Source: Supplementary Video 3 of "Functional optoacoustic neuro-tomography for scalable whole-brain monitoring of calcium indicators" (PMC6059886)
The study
The authors build an optoacoustic imager (pulsed light in, ultrasound out) that maps light absorption in 3D, and test whether it can follow a genetically encoded calcium indicator in zebrafish larvae and isolated adult brains.

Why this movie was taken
It compares two simultaneous readouts in a scattering adult brain. A brain from a 1.5-month-old HuC:GCaMP5G fish (calcium sensor in many neurons) is mounted in agarose and exposed to the neurostimulant pentylenetetrazole (PTZ), applied nearby. Excitation is at 488 nm, from the side, so lighting may be uneven. Top left: planar epifluorescence (green). Top right: optoacoustic view in the same x-y orientation. Bottom: 3D optoacoustic reconstruction in a box, shown from changing angles. Grey is pre-stimulus background absorption; hot colours are the differential absorption signal after stimulation. Colour scales are separately normalised, arbitrary units. Recorded at 25 frames per second; the printed clock runs from 1m:3s to 2m:59s (its zero is not stated). Scale bar 500 µm.

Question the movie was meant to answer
After the stimulant, do the fluorescence and optoacoustic signals change, where and when, and do the two readouts agree?

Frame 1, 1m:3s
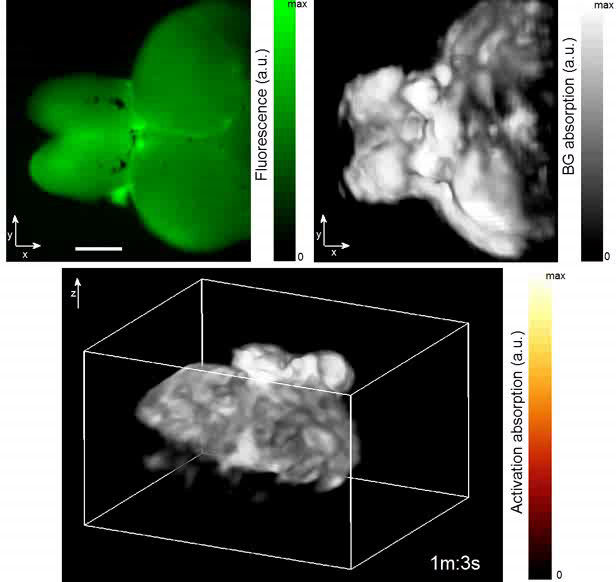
This is an excised adult zebrafish brain, its neurons still able to signal although the circulation is gone. The paired smaller lobes are most likely the telencephalon, and the two large domes behind them the optic tectum. Many neurons carry GCaMP5G: when they fire, calcium enters through voltage-gated channels and binds the sensor's calmodulin domain, and the fluorophore then both absorbs more 488 nm light and emits more. Fluorescence reports the emission, while optoacoustics detects the ultrasound launched by absorption, so one calcium rise should move both. PTZ blocks GABA-A receptors (PMC3544809); removing that inhibition should let excitation spread through recurrent circuits, as in other zebrafish seizure models. Because the drug must diffuse in, its onset may be gradual and uneven.

GCaMP5G glows at a resting level in all lobes, brightest in parts of the telencephalon and at its junction with the tectum, though side lighting and sensor density could explain that as well as activity. Dark specks near the junction are probably pigment cells. The absorption map shows the lobes and tissue well below the surface, likely combining sensor, pigment and residual blood. No activation signal is drawn over that background here, but one view cannot tell whether the neurons are quiet or the differential signal is simply not yet displayed.

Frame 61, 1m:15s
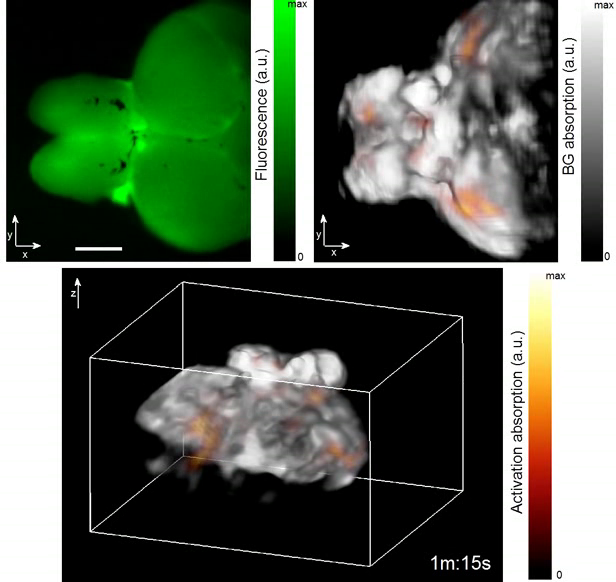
Neurons in several separate parts of the brain probably already have raised calcium, since the optoacoustic differential signal marks both tectal lobes, one telencephalic site and two weaker sites near the telencephalon-tectum junction within about 0.2 s of the blank opening view. No diffusing drug front would light all these sites in one step, so the display most likely came on over activity already under way, and the true onset is not shown. The later changes say more about the cells. The larger tectal patch strengthens from about 1m:12s, the opposite lobe gains too, and an outer group near that lobe's edge flares at 1m:13s to 1m:14s and nearly disappears by 1m:15s. Most surrounding tissue stays at background, so the response is regional.

GCaMP5G fluorescence shows no matching patches. It brightens by roughly 15% in a small area at one side of the junction, and dims by about as much at the front pole of the telencephalon on the same side. Falling calcium or local bleaching could cause that dimming. The lobe edges also creep inward by some 10-15 µm, so slight settling of the tissue could contribute to both readouts.

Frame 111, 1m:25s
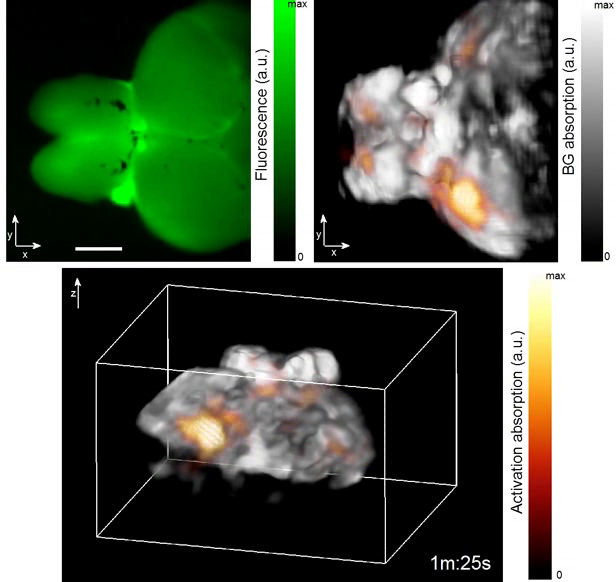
Neurons on one side of the brain are now being recruited strongly, with the lead passing between groups. The tectal patch swells first, from about 1m:16s to 1m:18s, while a small telencephalic site on the same side switches on. A compact calcium focus at the telencephalon-tectum junction then flashes near 1m:19s, drops for less than a second and is active again by 1m:20s, as the tectum eases. By 1m:23s the junction activity stretches toward the tectum, and in about the last second the tectal patch surges toward the top of the scale while the junction fades. Excitation passing between disinhibited groups about 0.4 mm apart could do this, too quickly for PTZ diffusing that distance. Because the tectum rose before the junction, neither is clearly the driver, and the groups could have escalated independently.

The opposite tectal lobe stays weak or eases slightly, so the activity has not generalised.

GCaMP5G fluorescence at the junction on this side brightens faster from about 1m:19s, when the absorption focus first flashes, and widens. It keeps rising as that focus fades, so the readouts agree in place and onset but not in decline. It shows no tectal counterpart, and its nearly steady lobe outlines make gross movement an unlikely cause of the surge; a deep source remains the likelier explanation.

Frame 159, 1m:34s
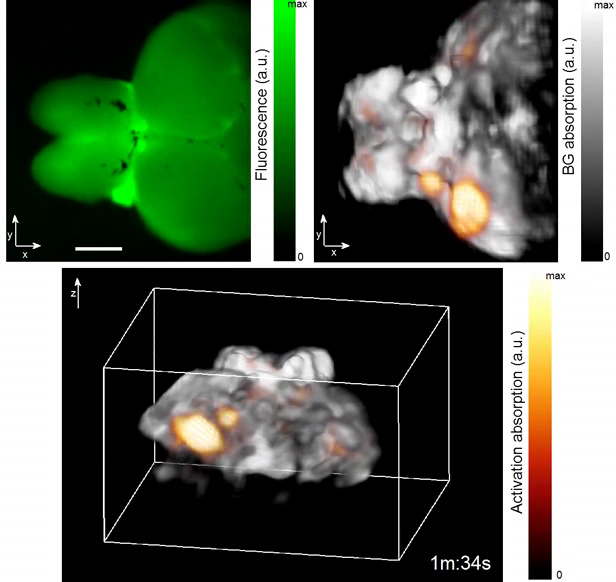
Neurons on the active side go through a partial lull and then a second, stronger surge of calcium. The tectal patch stays high until about 1m:26s, shrinks by 1m:28s, then grows over some 5 s into its largest and brightest focus so far. Calcium clearance and slow unbinding from GCaMP5G could account for the dip. The slow climb is better explained by repeated firing that recruits more disinhibited neurons than by one brief discharge.

The junction focus strengthens again from about 1m:29s, alongside the tectum, which never fell silent. Shared drive or mutual excitation is therefore as plausible as either group leading the other. During the lull the telencephalic site on the opposite side flares at about 1m:27s to 1m:29s, so that side is not inert. Both telencephalic sites then weaken and the opposite tectum stays faint, leaving activity concentrated on one side by 1m:34s.

GCaMP5G fluorescence reaches its maximum at nearly the same junction site by about 1m:28s and then holds, supporting a shared calcium source there. Its core sits at the display ceiling, but the unsaturated margin shows neither the junction dip nor the tectal surge either, so the readouts agree only in part.

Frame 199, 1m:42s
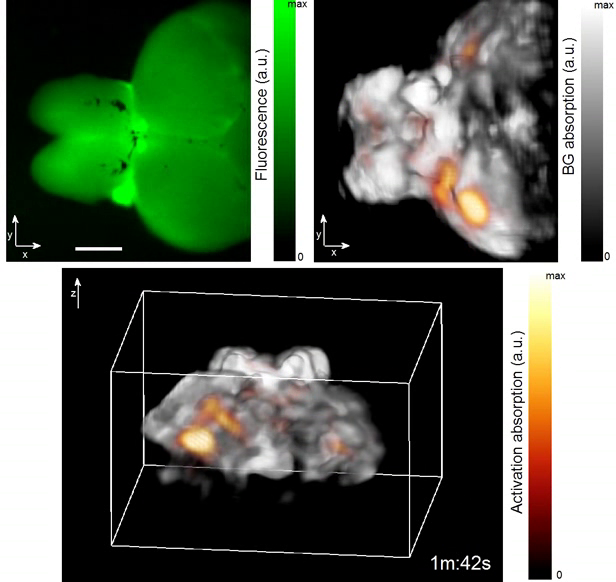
Calcium activity at the telencephalon-tectum junction now uncouples from the neighbouring tectum, then returns in a different pattern. The junction focus is still present at 1m:36s but almost gone by 1m:37s, a drop fast enough to fit neurons ceasing to fire and GCaMP5G releasing calcium. The tectal focus stays near its maximum until about 1m:38s and then shrinks without going silent, so its cells probably sustain firing through local recurrent excitation. This weakens the idea that one tightly shared drive sets both sites.

Around 1m:40s a weak strip between the midline and the junction lights up, and the midline group roughly doubles its signal and keeps it. By 1m:42s an elongated band of cells beside the tectal focus ignites, about 0.1 mm closer to the tectum than the compact junction spot and largely retracing the spread seen at 1m:23s. PTZ may have left several adjoining groups able to fire in turn, with the strip's earlier flash a possible trigger; one connected tract is another possibility. The opposite tectum stays faint.

GCaMP5G fluorescence at the junction stays bright and nearly unchanged throughout. That makes a shared source less secure, and the steady emission may come from more superficial cells.

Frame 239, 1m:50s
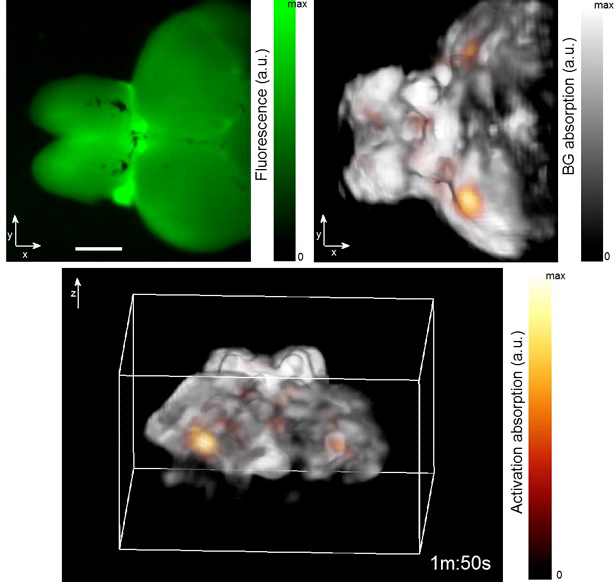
The re-ignited band beside the tectum falls quiet, while the tectal neurons keep calcium high. The band fades in pieces: one end has dimmed by 1m:44s while the other stays bright. The rest then weakens until little remains by 1m:49s. This uneven loss favours adjoining cell groups over one tract acting as a unit. Its fade over several seconds, slower than the earlier junction drop, suggests neurons gradually leaving the discharge. PTZ presumably remains, so fatigue such as transmitter depletion or potassium-driven hyperpolarisation may be limiting them.

The tectal focus shrinks overall without going silent. A small dip near 1m:45s and rebound by 1m:46s to 1m:48s are close to its second-to-second scatter, so they could be renewed firing or measurement noise. The midline group keeps the higher level it reached near 1m:40s, and the opposite tectum keeps a small focus, with no sign of spread.

GCaMP5G fluorescence at the junction eases only slightly as the band fades, further weakening the case for a shared source.

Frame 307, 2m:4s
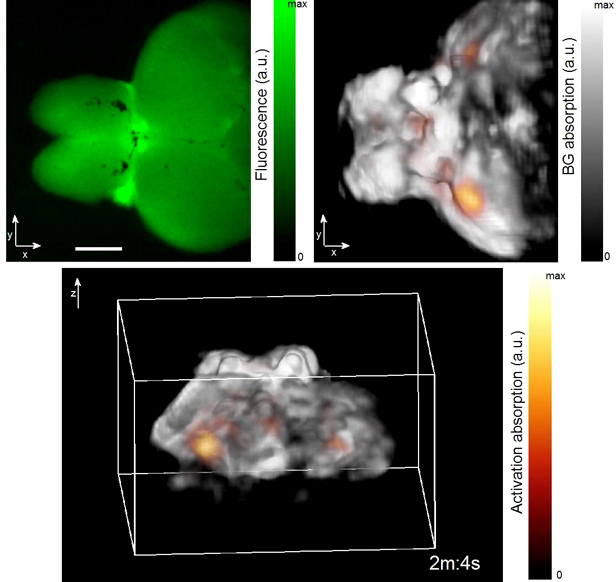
The tectal neurons on the active side hold a sustained high-calcium state rather than starting a new surge. Their focus stays in the same place, weakening around 1m:52s, peaking briefly near 1m:59s and then settling to a broader, less intense patch. With no lasting trend, this could be irregular bursting in a disinhibited local circuit, with GCaMP5G's slow calcium release smoothing individual discharges, or partly measurement noise.

The junction groups stay low, a little above background, and do not re-ignite when the tectum peaks, so tectal activity is apparently not enough to recruit them now. Lingering fatigue or weak coupling could explain that. The midline group, by contrast, climbs slowly through the interval, as if a separate circuit were gradually becoming more excitable. The opposite tectum keeps a weak focus and a faint telencephalic site on that side dims, so there is no general spread.

GCaMP5G fluorescence at the junction drifts down by about 5%, while the tecta do not dim. It does not follow the tectal fluctuations, so the readouts still diverge there.

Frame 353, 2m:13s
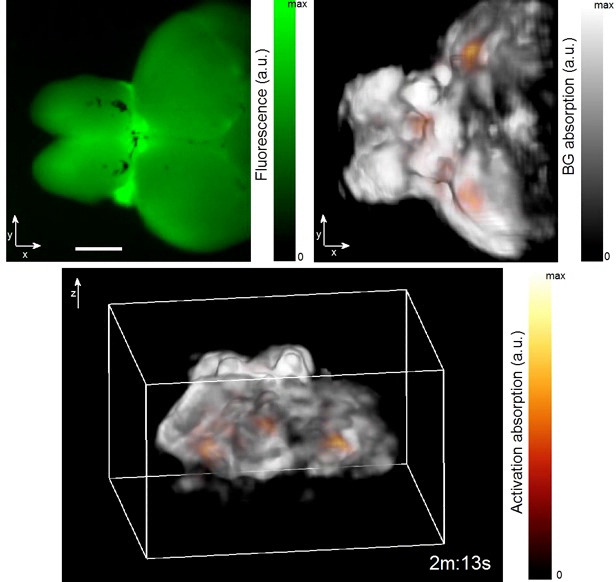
The balance of calcium activity now shifts across the brain, as the long-active tectal neurons quieten while those in the opposite tectum become more active. The first focus is still strong at 2m:7s, drops near 2m:8s and shrinks to a pale patch by 2m:13s. The opposite one rises steeply between about 2m:8s and 2m:10s and then holds. Opposite changes under the same illumination argue against bleaching or a brain-wide drift in signal. Fatigue could be silencing the first group while disinhibited cells opposite escalate independently; the close timing makes a commissural link possible, but it is not shown.

The midline group at the telencephalon-tectum junction, already raised by its slow climb, flares at 2m:11s to 2m:12s and returns to its raised level by 2m:13s, which fits a short burst on top of lasting activity. Weak flickers in the strip beside it and at the junction accompany the burst. It follows the opposite tectum's rise, so this flare did not trigger it. Activity is no longer concentrated on one side.

GCaMP5G fluorescence shows neither the tectal exchange nor a clear midline flare, so these sources may lie too deep for it to resolve.

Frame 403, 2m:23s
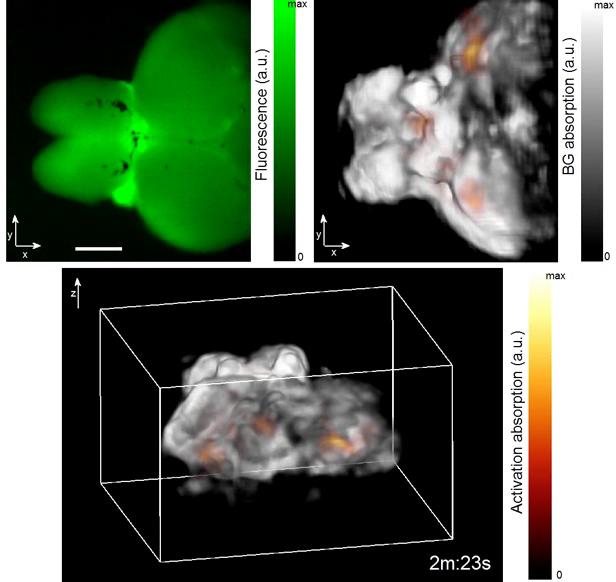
The tectal neurons opposite the original focus now hold the strongest calcium signal, while the first tectal group keeps weakening, to about half its level at 2m:13s, without falling silent. The dominant focus persists for the whole interval, which fits sustained firing in a disinhibited local circuit. Near 2m:23s it looks more elongated and a faint patch appears for about a second farther out in the same lobe, where an outer group flared at 1m:13s to 1m:14s. Those cells may be rejoining, but so brief a signal could still be a fluctuation.

On the original side, the junction group rises weakly around 2m:15s to 2m:16s and subsides by 2m:18s. The adjacent tectum does not surge with it, so coupling between them looks weak at this stage. The midline group keeps its raised level throughout.

GCaMP5G fluorescence at the junction begins a second, slower rise, gaining about 6% over the interval while the tecta do not brighten. It starts with the weak absorption activity there but continues after that subsides, so the two readouts again share a place and only roughly a time. More superficial cells gaining calcium could explain the lag. The opposite tectal focus still has no fluorescence counterpart.

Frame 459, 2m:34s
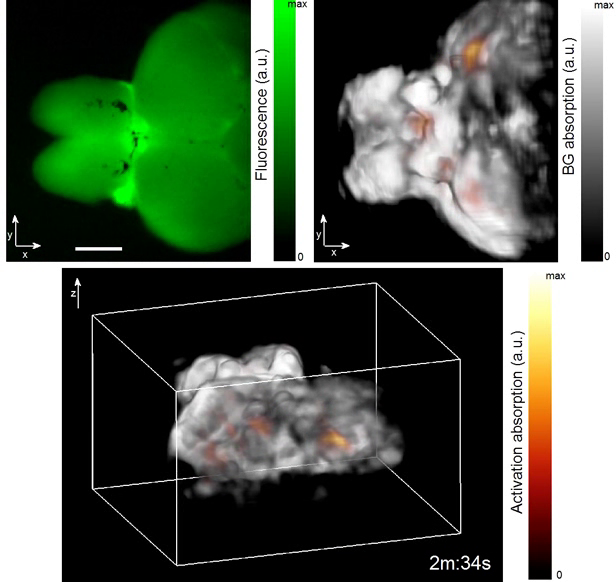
The tectal neurons opposite the original focus keep calcium high, while the first tectal group continues to wind down. The dominant focus holds its place with only small fluctuations, and the original group fades steadily from a distinct patch to a faint trace, roughly halving its signal over the interval. With PTZ presumably still present and one site persisting as the other declines, local fatigue explains the loss better than drug washout or a brain-wide fall in signal. Both sites had been active together, so this need not mean that one suppresses the other.

The outer patch in the dominant lobe lights twice, at about 2m:28s to 2m:29s and 2m:31s to 2m:33s, and is absent at 2m:34s. Its return to nearly the same place as before favours a small group firing intermittently over random noise, though not lasting recruitment of neighbouring cells. The midline group stays modestly active, without a new burst.

GCaMP5G fluorescence at the junction completes its second rise by about 2m:28s and stays bright, while absorption there remains low. It shows no counterpart to the tectal decline, so the readouts still disagree.

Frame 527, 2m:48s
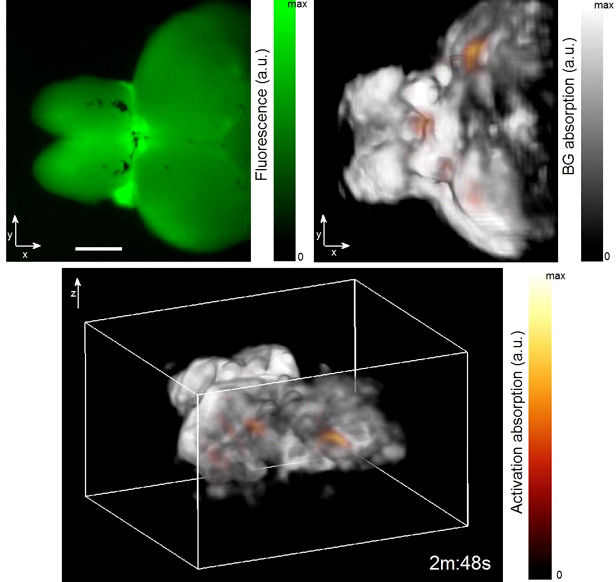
The active groups settle into a quiet period without bursts, and no new group is recruited. The opposite tectal focus stays strongest and keeps its place, dimming slightly only after about 2m:46s. The midline group stays modest and the junction faint. The original tectal group goes on sinking, to a barely visible trace by 2m:48s, so its decline has slowed but not stopped.

GCaMP5G can follow calcium events lasting longer than about 0.2 s (PMC6514437), so signals that hold for most of 14 s at the opposite and midline sites imply that calcium is being held up. Continued asynchronous firing under PTZ could do this, as could poor calcium clearance in prolonged depolarisation or in an excised brain short of energy. The lack of distinct bursts makes sustained firing less certain, and a fixed offset from the pre-stimulus background could also contribute.

GCaMP5G fluorescence at the junction falls back by several percent from its second peak, while the tecta hold steady. It still shows no tectal foci, and its slow decline has no clear partner in the faint junction absorption.

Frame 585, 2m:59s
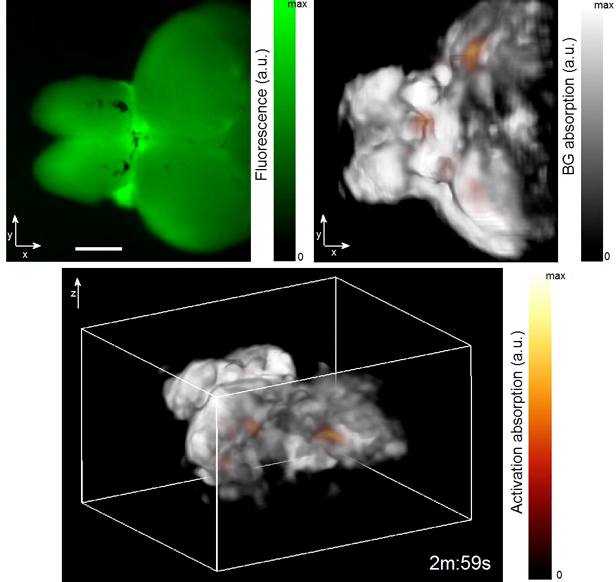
The dominant tectal neurons begin to lose calcium, with only a weak, transient activation beside them. Their focus keeps its place but declines by roughly a third from its earlier plateau, mostly by 2m:51s, and does not recover. Fatigue like that proposed for the first tectal group could explain this, as could bleaching or failing health of the excised tissue. Cells farther out in the same lobe raise their calcium from about 2m:49s, stay up until about 2m:52s and are back near background by 2m:54s. A patch lasting some 3 s where fainter ones came and went before favours a small, intermittently firing group over random noise. The main focus weakens as they light, so they were probably not lit by a simple surge spreading from it.

The midline group stays modest and eases slightly, while the junction and original tectal groups are close to background. Continued firing, poor calcium clearance and a baseline offset all remain possible.

GCaMP5G fluorescence shows no outer-patch counterpart, and its junction signal goes on falling. Across the movie, the readouts overlap near the junction, in an early rise and loosely in a second one; the tectal foci appear only in absorption, consistent with sources too deep for planar fluorescence to resolve, though that depth explanation is inferred.

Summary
In this excised brain, neuronal firing lets in calcium, which binds GCaMP5G and raises both its absorption and its emission. PTZ blocks GABA-A receptors and probably frees recurrent circuits to fire excessively. The first view shows background only, but 0.2 s later separate groups in both tectal lobes, the telencephalon and the junction already show raised absorption, so onset is not captured. From about 1m:16s the tectal group on one side, then a junction group from 1m:19s, escalate in turn, and the tectal signal is highest from about 1m:34s to 1m:38s. The junction group drops out by 1m:37s and an adjoining band, already active at 1m:23s, re-ignites from about 1m:41s to 1m:49s. A midline group climbs from 1m:40s and flares at 2m:11s. From 2m:8s the first tectal group declines as the opposite one strengthens. That one stays dominant to 2m:59s, losing about a third of its signal after 2m:46s, with the midline group modest and the original side nearly silent. Activity shifted among local groups and never filled the brain, unlike the generalised seizures of PTZ-treated larvae (PMC6424556). Local fatigue under lasting disinhibition is a likely explanation, but unproven.

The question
The movie answers it partly. Both readouts change. Absorption is raised in discrete groups from the start, peaks in one tectal lobe near 1m:34s and is strongest in the opposite lobe after 2m:9s. Fluorescence brightens mainly at one side of the telencephalon-tectum junction, by nearly 40% on the display scale by 1m:28s, with part of the spot saturated. It falls to about 22% above its start by 2m:4s, rises again to over 30% by 2m:28s and then declines. The readouts agree roughly in place there, and both accelerate near 1m:19s. They part afterwards: absorption at the junction flickers within seconds and is gone by 1m:38s, while fluorescence changes over tens of seconds. Its second rise follows only weak absorption activity at 2m:11s to 2m:16s. The tectal foci have no fluorescence counterpart. In the study's larval recording the two traces nearly overlie each other, so the sensor can move both; deep sources in scattering tissue could explain the difference here. Without a stated PTZ time or an untreated brain, the movie cannot prove that the drug caused the changes.

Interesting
First, dominance passes between tectal lobes, with the fall and the rise starting within a second or two of each other near 2m:8s. Fatigue on one side with independent escalation opposite, or commissural interaction, could do this. The exchange itself is fairly certain, its cause is not. Repeat it with paired electrodes, before and after cutting the commissures.

Second, the foci project within the tectal lobes but appear below their surface in the volume, so some might belong to underlying midbrain or hypothalamus rather than to the tectum as I called it. I am moderately sure they are deep and unsure of their identity. Register the volume to an atlas, then section the brain and image calcium in slices.

Third, after 2m:34s the opposite tectal and midline groups hold raised absorption without clear bursts and only later ease. This could be asynchronous firing, failing calcium clearance in an energy-starved brain, or a baseline offset. I cannot choose between them. Add tetrodotoxin during the plateau, vary oxygen supply, and compare with brains expressing a calcium-insensitive fluorophore.

